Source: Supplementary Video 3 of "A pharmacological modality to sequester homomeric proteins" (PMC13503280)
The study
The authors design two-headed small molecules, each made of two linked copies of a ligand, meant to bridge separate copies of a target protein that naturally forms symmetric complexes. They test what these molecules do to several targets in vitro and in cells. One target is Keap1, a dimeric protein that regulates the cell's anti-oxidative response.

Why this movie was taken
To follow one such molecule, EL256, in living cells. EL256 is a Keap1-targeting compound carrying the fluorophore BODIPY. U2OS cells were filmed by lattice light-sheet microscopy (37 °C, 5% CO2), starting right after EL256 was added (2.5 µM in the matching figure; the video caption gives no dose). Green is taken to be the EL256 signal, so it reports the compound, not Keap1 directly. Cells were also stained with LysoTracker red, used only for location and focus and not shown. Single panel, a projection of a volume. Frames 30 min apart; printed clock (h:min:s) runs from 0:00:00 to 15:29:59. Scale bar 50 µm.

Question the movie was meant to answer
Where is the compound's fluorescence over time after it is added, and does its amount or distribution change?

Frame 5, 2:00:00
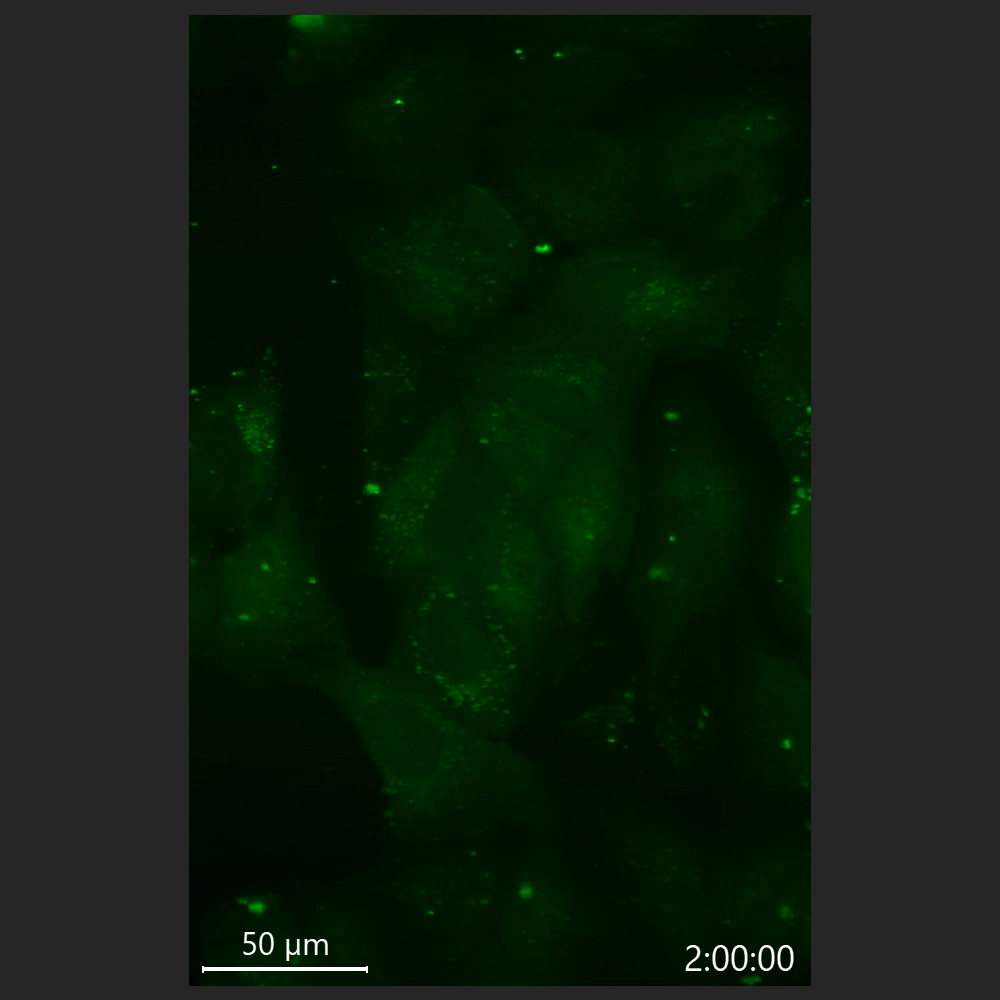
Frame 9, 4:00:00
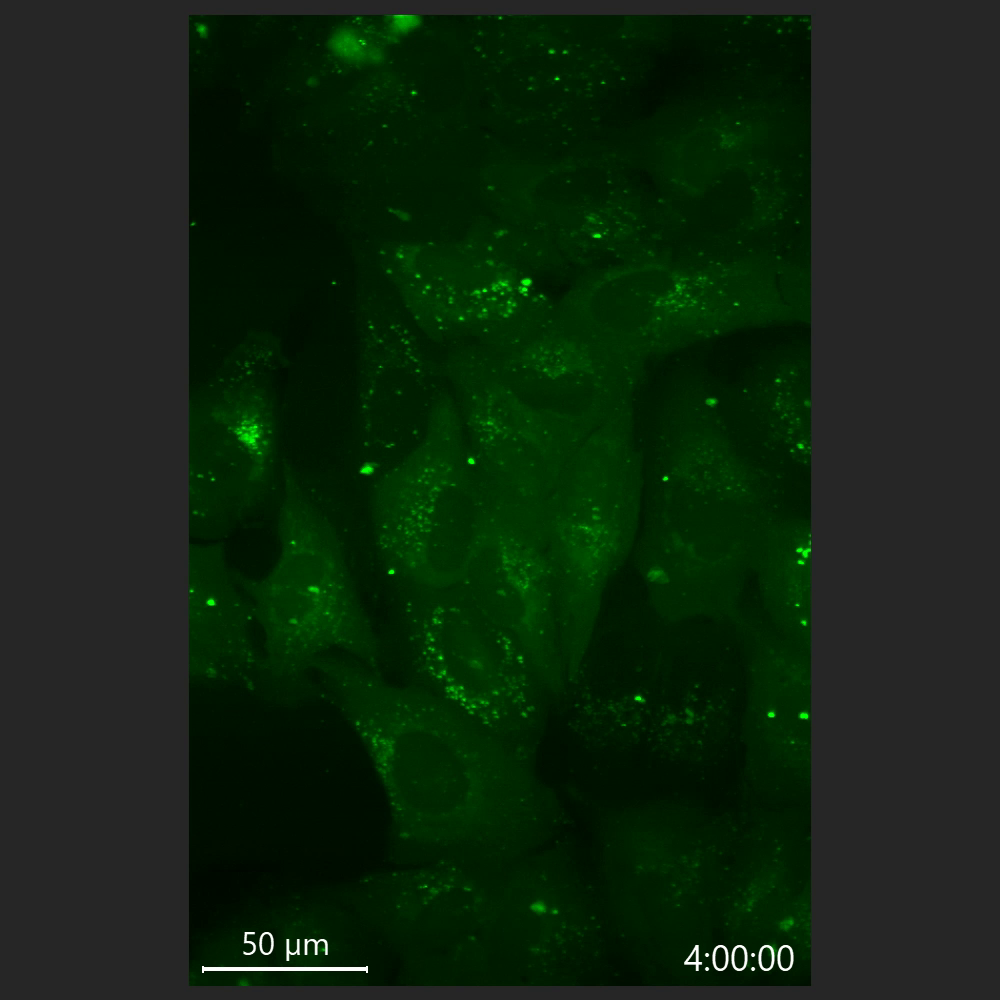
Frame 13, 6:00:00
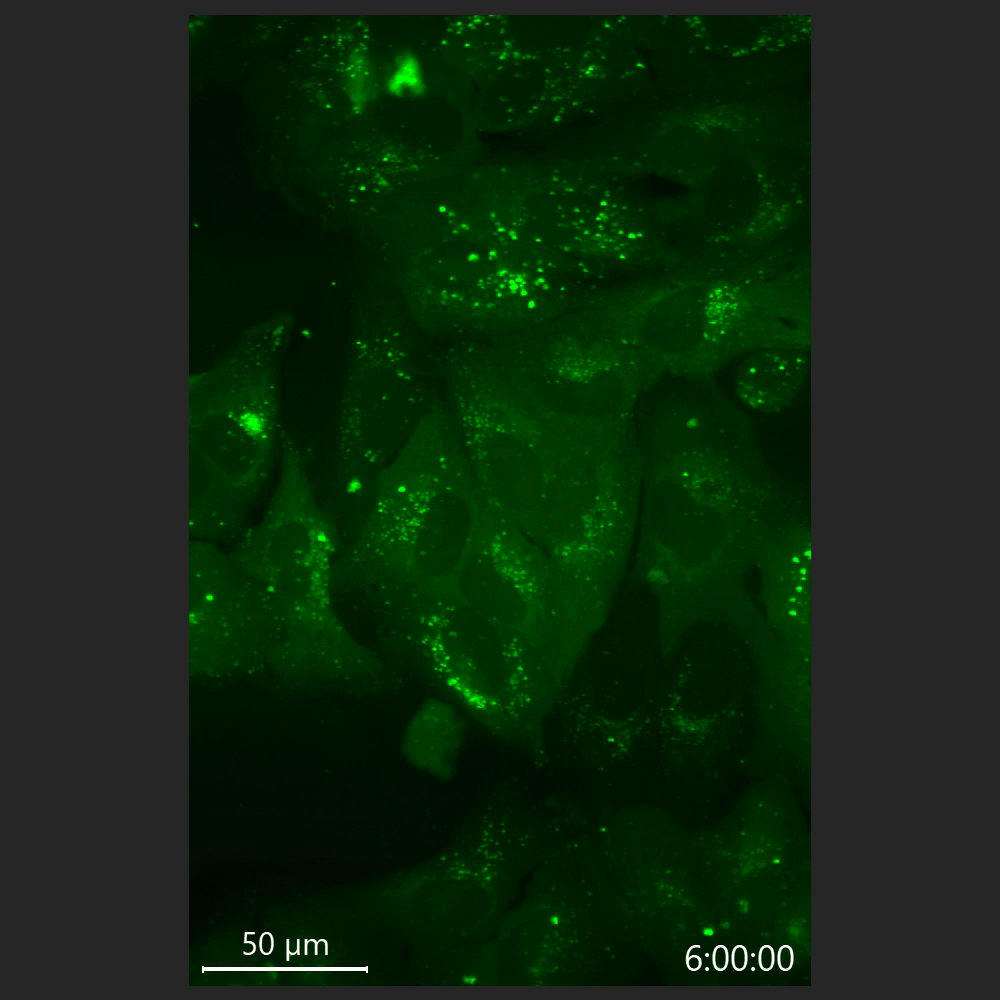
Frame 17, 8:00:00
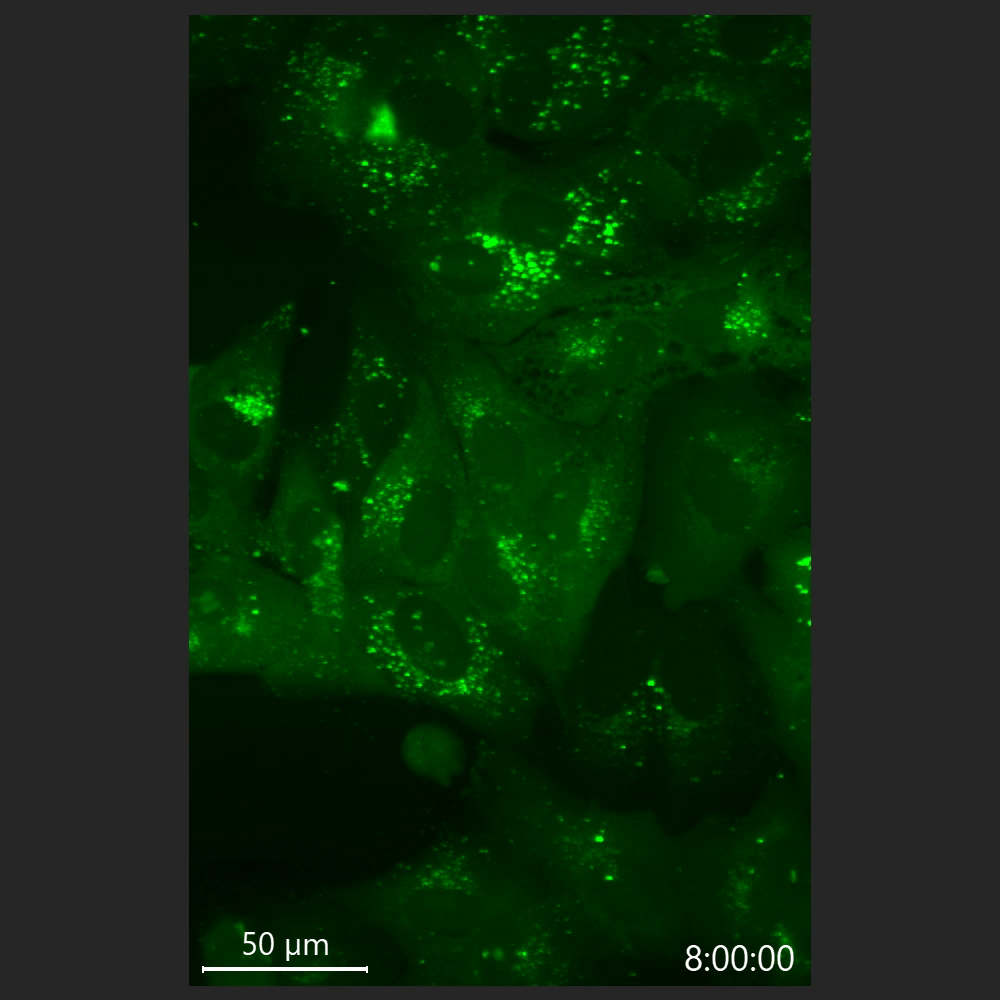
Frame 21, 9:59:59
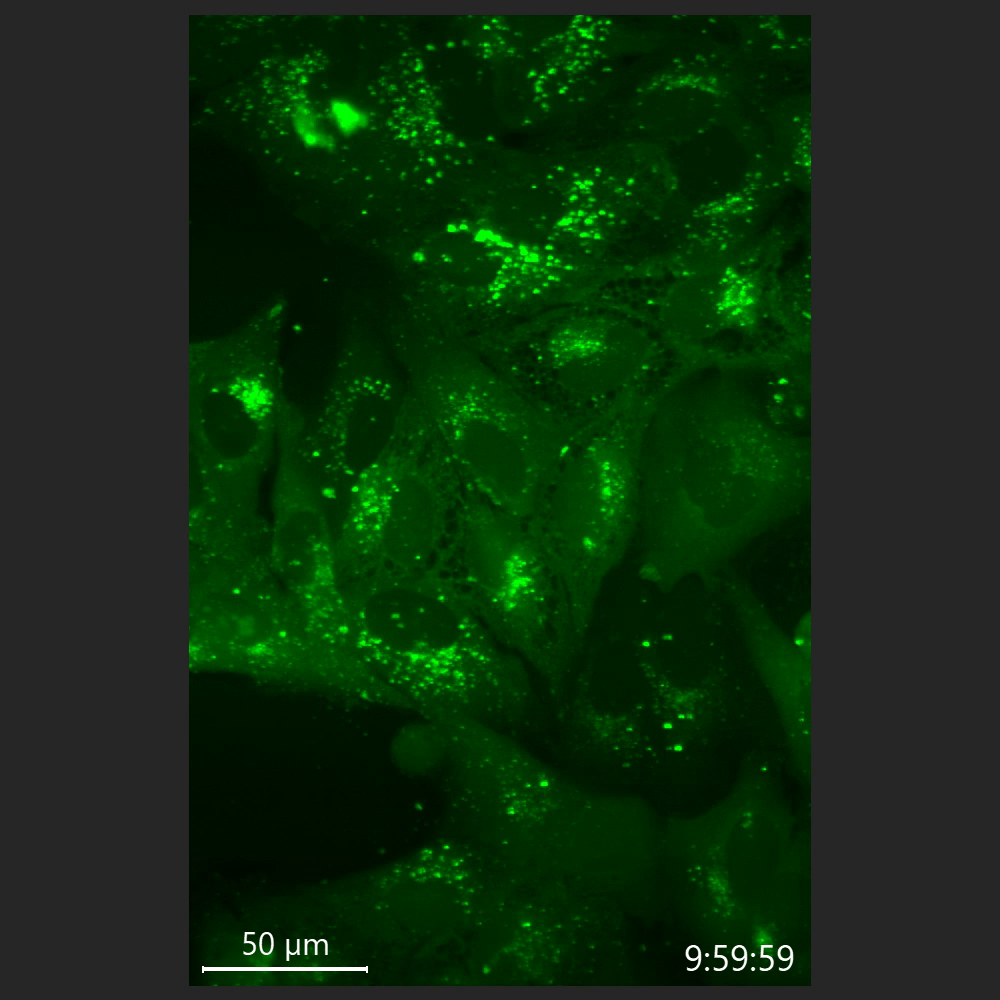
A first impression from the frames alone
The diffuse EL256 pool forms first and rises little later, while the punctate pool grows for the rest of the movie. Seen: haze appears by 0:30 and fine puncta are clear by 1:00. After about 6:00 the bodies brighten and crowd far more than the cytoplasm does (the earlier summary gives over fourfold against under half). Inference: the cytoplasm is close to a steady state while a sink keeps filling. The sink could be lysosomal or membrane trapping, Keap1-EL256 assemblies growing above a threshold, or autophagy delivering such assemblies to lysosomes. A nearly buffered dilute pool beside a growing dense pool is what assembly above a threshold predicts, but simple trapping predicts it too. Saturation of bright clusters and focus changes limit the numbers.

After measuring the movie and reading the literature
Drug haze slows while bright spots keep growing
In all 12 cell areas measured in one film, a glowing drug's bright spots grew more than its even haze between 6 and 13 hours, but a threshold for forming the spots is not needed to explain this.

EL256 is a two-headed Keap1 ligand carrying a green fluorophore. The first reader saw a haze that formed first and later rose little while bright bodies kept growing, and asked whether the haze was buffered. The tests that would name the cause (lysosome overlap over time, bafilomycin, Keap1 knockout, a one-headed analogue, several doses) cannot be run here.

The later split is real. Between 6:00 and 13:00 spots outgrew haze in 12 of 12 cell areas, median 2.85-fold against 1.30-fold. The reader's figures are too strong: spots exceeded fourfold in 2 of 12, and haze stayed under half in 9 of 12. At 9:30 one of 12 went the other way. Whole-field averages in both other movies agree, but the movies share frame-to-frame fluctuations and are probably one session.

Haze did not come first. In-cell maxima jump from 4 to 427 in the first half hour, partly from compound clumps. Haze then more than doubles from 1 to 6 h. All three movies brighten 39-53% between 3:00 and 3:30, a likely focus or gain change close to the 4.5 h onset the paper gives.

A threshold is not needed. Whole-field spot signal follows the running integral of haze (R2 0.98-0.99), though Video 1 is over-predicted and the apparent rate drifts. Nor does one simple trap fit every cell: haze and spots correlate weakly between areas (r 0.18-0.36), and spot gain per haze varies about sixfold. One universal threshold fares worse, because spots exist at very different haze levels; modest, narrowing haze spread is the point in its favour. Assembly limited by each cell's Keap1 survives, since mixtures need not clamp the dilute pool.

The sink is unidentified. At 20 h roughly 70-80% of punctum volume is shared with Keap1 in fixed cells. EL256 also has a tertiary amine that its parent linker lacks, so lysosomal trapping is plausible; LysoTracker was recorded but not reported. A fluorescent drug moving from haze to lysosomal spots is known.

The paper describes slow uptake and growing puncta. What is added is a separate haze measurement, earlier faint puncta and cell-to-cell differences. Rising background, clipping, projection and hand-placed boxes limit the numbers. This is a modest refinement with an ordinary sufficient explanation.

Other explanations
(a) One common saturation threshold with clamped haze, about 10%. For: haze slows; spread of haze between areas is modest and narrows (CV 0.24, 0.22, 0.19). Against: faint puncta from 0:30 at far lower haze; haze at 6 h ranges 18 to 46 between areas that all have spots, and keeps rising in 3 of 12; at 1:30 a dim pair has haze 6.5 with 18% of signal in spots, another cell haze 21 with 4%. Thickness, early clumps and hand-placed boxes weaken this.
(b) Two-component assembly of Keap1 and compound, where haze need not be clamped, about 20%. For: unequal cells are expected if Keap1 differs, and buffering is known in theory to fail in mixtures. Against: no Keap1 readout in the movie; hard to refute. Overlaps with a Keap1-type sink.
(c) Display, blur, gain or detection makes the whole split, about 15%. For: shared jump, rising wedge, projection, unknown gamma, and fold-change depends on threshold. Against: 12 of 12 areas; the gain-insensitive spot-to-haze ratio rises about sixfold from 1 to 14 h (0.047 to 0.281), and bodies visibly enlarge.
(d) Endocytosed compound clumps feed early puncta: a likely contributor, not measured separately.

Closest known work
Nearest opened: PMC13503280, the source paper (text passages, supplements). Same data; it reports slow uptake and later puncta growth. Left as new: haze and spots measured separately, faint puncta from 0:30, unequal cells, and a shared jump near the reported onset.
PMC6315953 (opened in passages): fluorescent FGFR inhibitor goes from haze to focal within minutes; signal is lysosomal and made diffuse by chloroquine or bafilomycin. Same pattern, different drug, much faster, no assembling target.
PMC8289413 (opened in passages): simulations of when the dilute pool is or is not clamped; no drug uptake.
Search listing only, not opened: PMC5590147, PMC13144616 (lysosomal drug reservoirs), PMC7033280 (compound-induced foci), PMC8016958 (BCL6 polymerisation).

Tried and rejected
A universal clamp was tested by haze at early puncta and by haze across cells, and disfavoured. A linear sink with one rate for all cells fails per cell. Correcting the 3:30 step barely changed whole-field fits (R2 0.984-0.989). A growing rate improved the main fit only from 0.987 to 0.989. A stricter haze estimate using puncta-free pixels was flat after 6 h (23, then 19-25), but its pixel set shrinks as bodies crowd, so it was not relied on. First cross-movie script gave no output, rerun as a check. Field matching: best 0.55 against a 0.74 same-movie control. Nuclear haze and frame-by-frame single-cell tracking were not done; cells were re-identified by eye at three times.

